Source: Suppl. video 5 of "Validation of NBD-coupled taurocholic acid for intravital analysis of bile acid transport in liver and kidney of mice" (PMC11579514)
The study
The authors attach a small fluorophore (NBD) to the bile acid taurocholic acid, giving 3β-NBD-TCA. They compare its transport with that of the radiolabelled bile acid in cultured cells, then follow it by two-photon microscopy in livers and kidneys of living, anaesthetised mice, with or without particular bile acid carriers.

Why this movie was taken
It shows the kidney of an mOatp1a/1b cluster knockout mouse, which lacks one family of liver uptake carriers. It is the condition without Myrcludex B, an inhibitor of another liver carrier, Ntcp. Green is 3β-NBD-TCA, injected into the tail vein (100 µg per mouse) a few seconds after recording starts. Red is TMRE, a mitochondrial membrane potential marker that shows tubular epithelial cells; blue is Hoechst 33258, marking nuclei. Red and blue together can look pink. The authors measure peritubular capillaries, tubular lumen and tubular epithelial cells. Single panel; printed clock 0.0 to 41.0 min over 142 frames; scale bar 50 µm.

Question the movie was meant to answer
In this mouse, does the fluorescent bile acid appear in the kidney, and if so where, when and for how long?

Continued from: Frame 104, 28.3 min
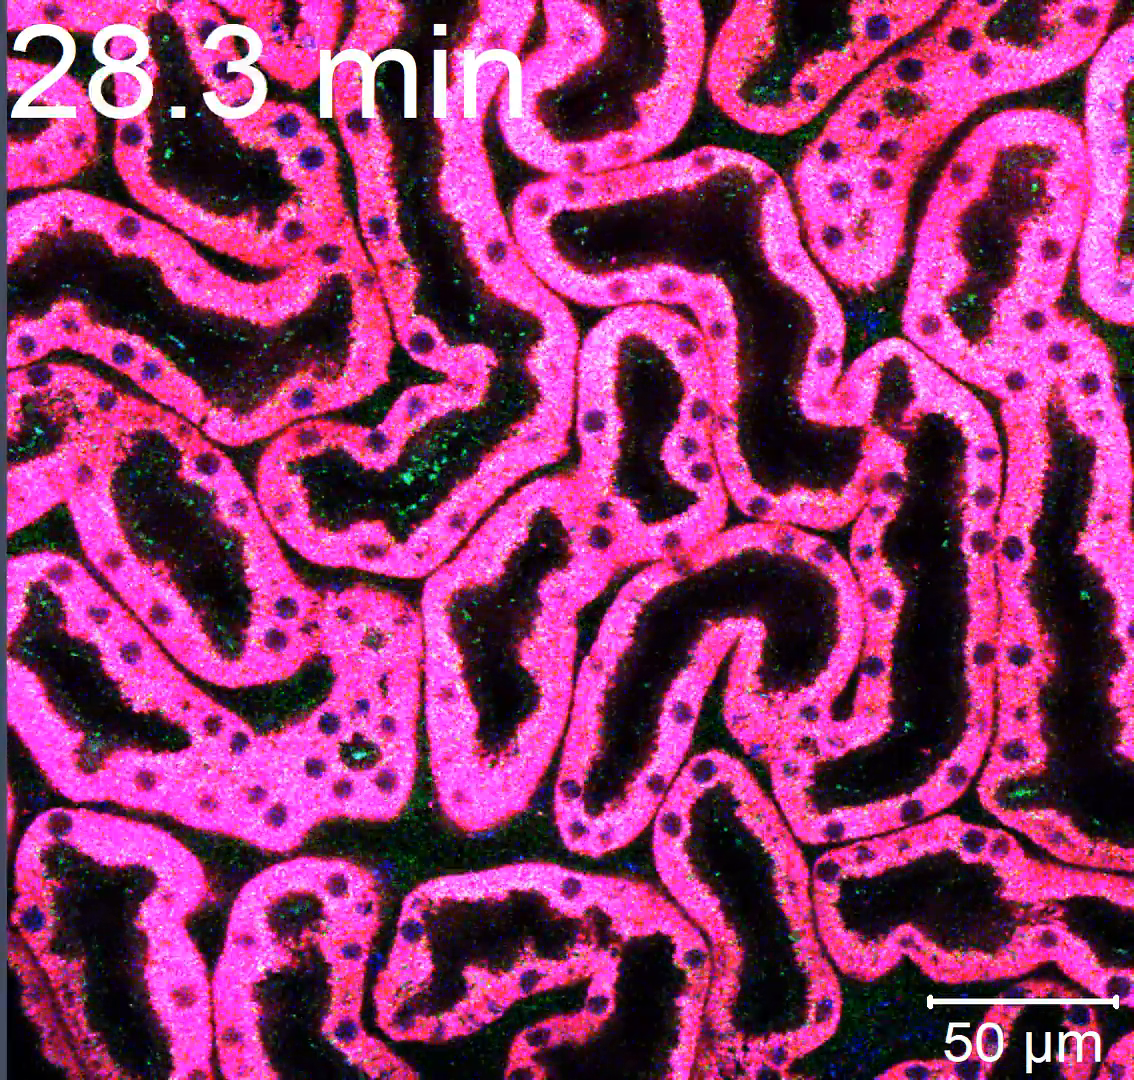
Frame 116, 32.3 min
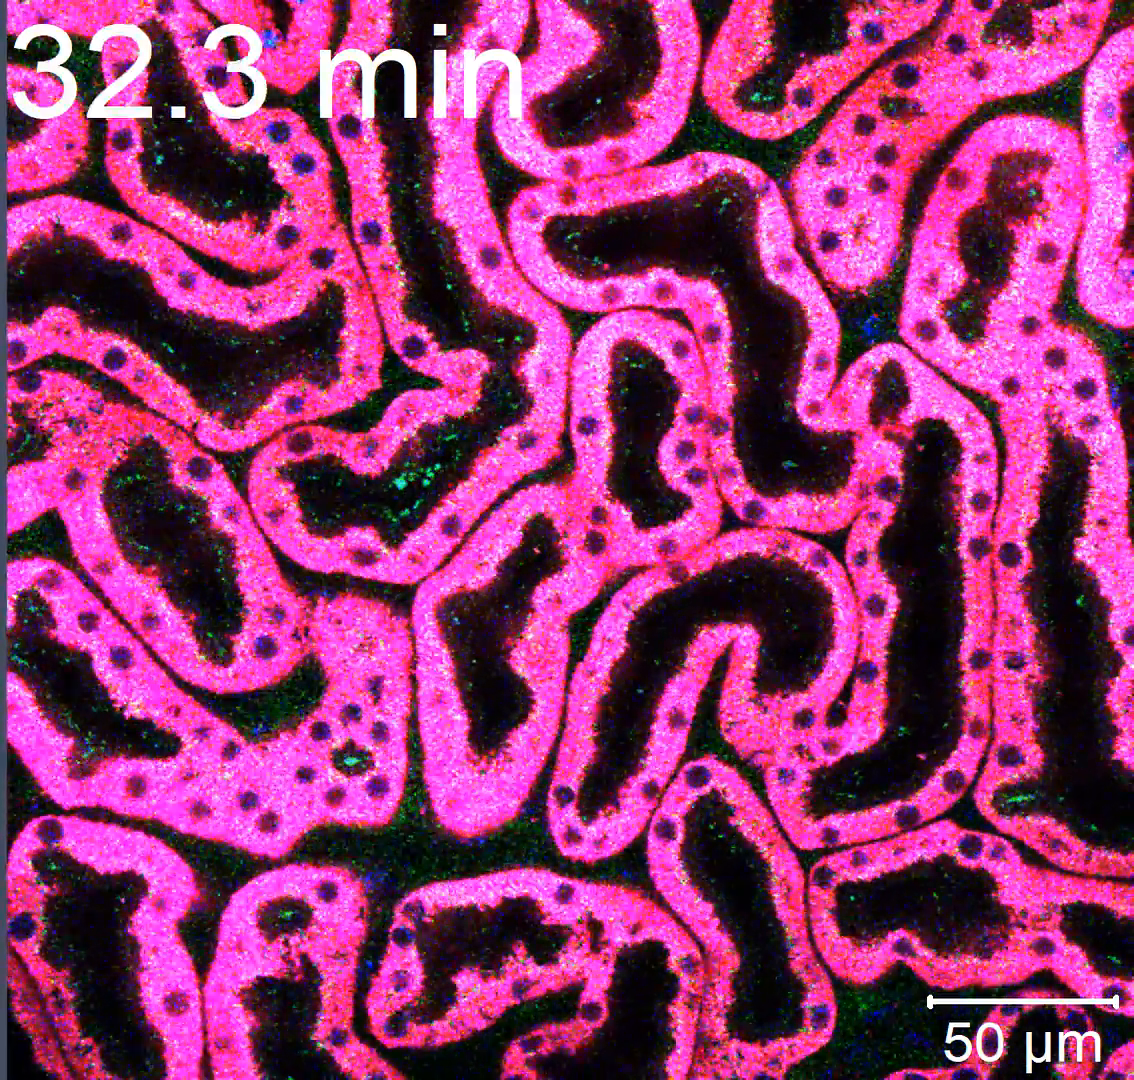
The kidney is still in its near-steady state: half an hour after the pulse, renal blood shows no second wave of 3β-NBD-TCA. Peritubular capillaries and the wedges between tubules keep the faint signal they had before injection, so background haze is enough to explain it and no residual tracer needs to be assumed.

The tubules still show no excretion of the bile acid, because their lumens gain no diffuse signal. The tissue shifts sideways by about two micrometres, and the speck in the small, nearly closed lumen shifts with its surrounding nuclei; the main cluster stays within its tubule. These brighter specks are therefore real material, probably lodged against the epithelium or in slow-moving luminal content, rather than detector noise. Their identity remains unknown.

Epithelial TMRE signal stays strong, so there is no widespread loss of mitochondrial polarisation, and again no visible bile acid accumulation.

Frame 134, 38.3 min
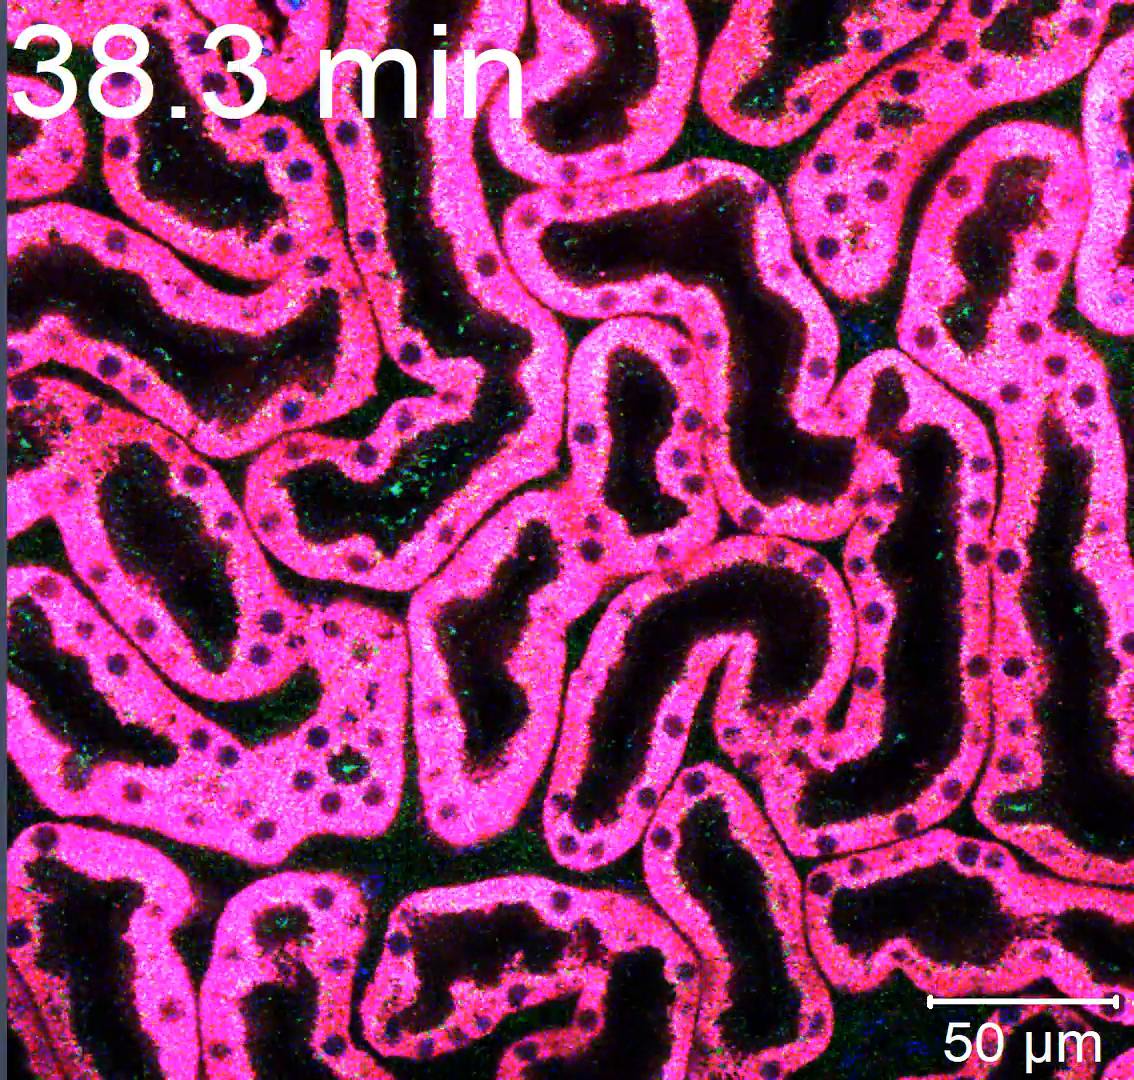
The kidney stays in its near-steady state: from 32.3 to 38.3 min the peritubular capillaries and the wedges between tubules stay close to their pre-injection level, and 3β-NBD-TCA gathers in neither epithelium nor lumen. A slight brightening at about 33–35 min affects the NBD and Hoechst channels together, so it does not signal returning bile acid. The pulse was therefore largely a passage through renal blood, mostly over within minutes. That brevity fits continuing liver uptake through Ntcp, although this mouse alone cannot prove it.

Between 37.3 and 38.3 min the imaged plane slips within the tissue: several nuclei are exchanged for others, and the crescent of capillary or interstitium between two tubules looks narrower, so this is not vessel constriction. The main luminal cluster looks more scattered in the new plane, while the speck in the small lumen persists; neither change signals excretion.

The epithelium keeps strong TMRE signal and the lumens stay open, so the tubules show no sign of gross mitochondrial failure or collapse after brief exposure to the bile acid.

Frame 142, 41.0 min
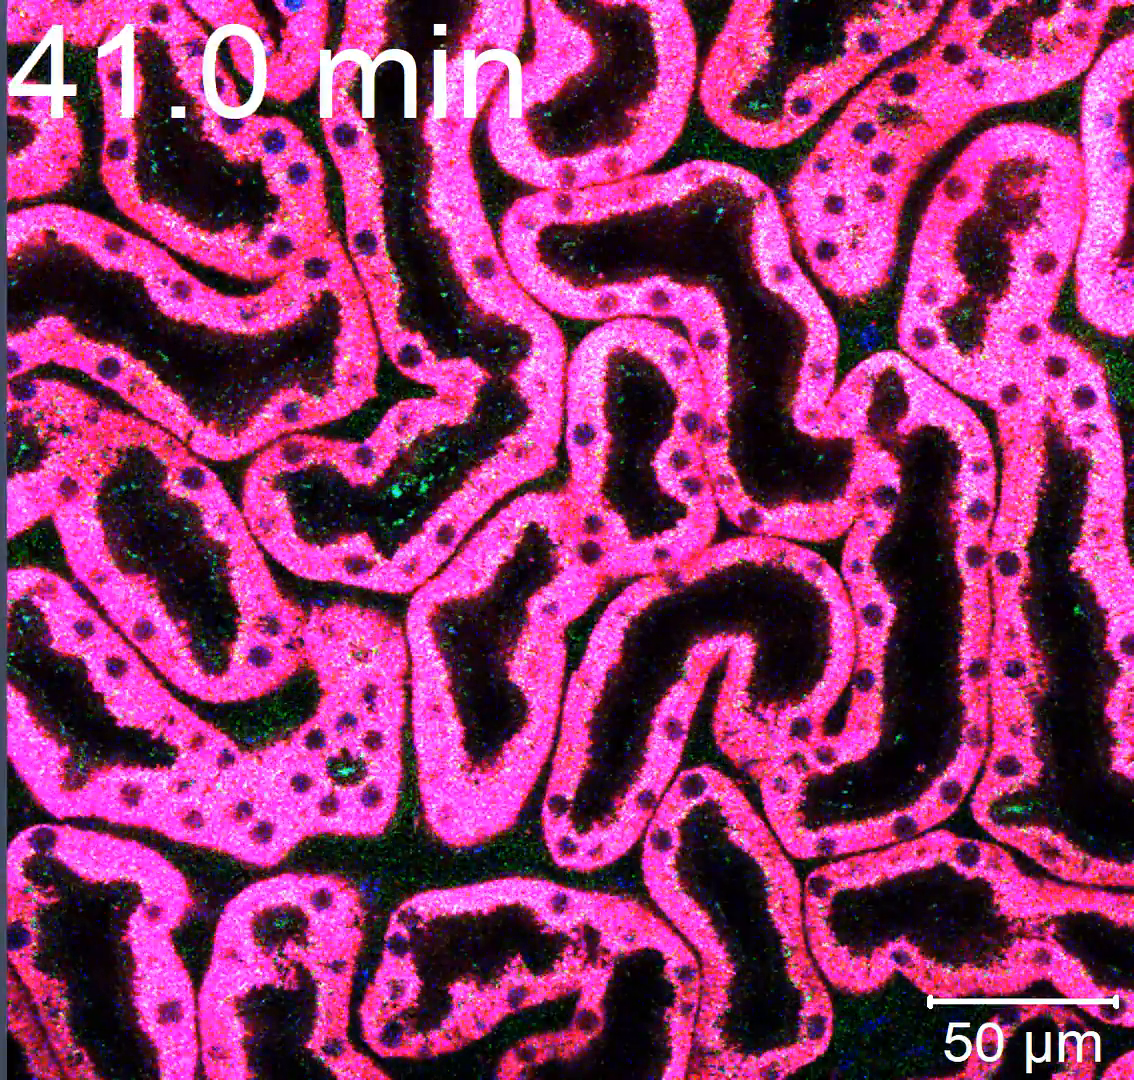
The kidney ends the recording in the near-steady state that its blood reached by about 8 min. From 38.3 to 41.0 min the peritubular capillaries and the wedges between tubules are no brighter than before injection, and neither epithelium nor lumen gains 3β-NBD-TCA. The cluster in one tubule and the speck in the small lumen flicker in brightness but persist, so they still look like retained material rather than tracer flowing past in urine. A few nuclei change with slight focal drift.

In this mouse, then, the bile acid appears in renal blood within about 20 seconds of recording, loses about 85% of its added signal by 6 min and is undetectable there by about 8 min. At most a faint, temporary trace reached the brush border, with no sustained cell accumulation and no visible labelled urine. The liver probably removes most of the tracer through Ntcp. The study's Myrcludex B-treated knockout mouse supports this: its renal capillaries keep more than half their plateau signal at 30 min, and its brush border and epithelium fill clearly. That is one mouse per condition, and a wild-type kidney would be needed to show what losing Oatp1a/1b costs.

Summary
In this renal cortex, tubules reclaim filtered solutes and peritubular capillaries carry them away, while bile acids reach the kidney only in blood the liver has not yet cleared. Before injection, the epithelium held strong TMRE signal, reporting polarised mitochondria, and the lumens were open. 3β-NBD-TCA entered the capillaries after about 0.2 min, peaked at 0.3–0.4 min as the bolus first passed, then held a plateau about a quarter lower to about 1.3 min. It fell with a half-life of about 2 min, leaving some 15% of its added signal at 6.0 min and none detectable by about 8 min; the faint signal that remained to 41.0 min was no stronger than the pre-injection haze. From about 2 min the luminal borders gained a faint NBD-channel signal, about a fifth above the start, which faded after 20 min; it may be a trace of filtered bile acid. No sustained accumulation or labelled urine appeared. Hepatocytes probably removed much of the tracer through uninhibited Ntcp, while albumin binding probably limited filtration; neither was imaged here. TMRE stayed strong, though displayed at its ceiling, and the lumens stayed open, so the tubules showed no gross mitochondrial failure or collapse. Small shifts in nuclei and tubule outlines reflect tissue and focal drift.

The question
Yes: the fluorescent bile acid appears in the kidney, chiefly in peritubular capillaries and the adjoining wedges between tubules. It arrives within about 20 seconds of recording, stays high to about 1.3 min, is largely gone by 6 min and undetectable by about 8 min. The movie answers this clearly for blood: 0.0 min gives the baseline, 0.3–1.0 min the filling, and 1.3–8 min the loss. It answers only partly for epithelium and urine: a faint gain at the luminal border, and a still smaller one in the cytoplasm, follow the blood at 2–6 min, close to the detection limit and partly confounded by slower sampling and later by focus. The companion kidney of a Myrcludex B-treated knockout mouse shows what clear entry looks like: blood stays bright to 30 min, and brush border and epithelium fill strongly. That contrast, and a liver recording from an untreated knockout mouse whose hepatocytes fill within minutes, supports clearance by Ntcp, with one mouse per condition. The movie cannot show what the missing Oatp1a/1b carriers contribute. They may contribute little for this tracer, because human OATP1B1 and OATP1B3 do not transport it [PMC12169615].

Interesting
1. Luminal specks precede injection, and several persist for 41 min, some also in the Hoechst channel. They could be shed brush border, debris or secreted dye that filtrate fails to wash out. Their persistence is fairly certain, their identity is not. Imaging unstained mice, emission spectra and a filtered dextran would test this.

2. The tubule cytoplasm, not only nuclei, gives signal in the Hoechst channel, and its balance with TMRE differs between and within tubules. NAD(P)H autofluorescence could contribute, so the differences might reflect segment or metabolic state; dye bleed-through or depth could also explain them. Confidence is low to moderate. Imaging before Hoechst, fluorescence lifetime and segment markers would help.

3. The luminal borders gain a faint NBD-channel signal one to two minutes after the blood fills, and keep it after the blood has cleared. If real, a little bile acid is filtered and held at the brush border even when Ntcp works, probably for recapture by Asbt. Confidence is low to moderate: the gain is small, and autofluorescence or the change in sampling rate could contribute. A vehicle injection sampled the same way, and an Asbt inhibitor, would test it. The wedges between tubules, by contrast, fill in step with the capillaries and share their peak, so they are more likely cell-poor plasma than interstitial fluid; a vessel-retained dextran would decide.

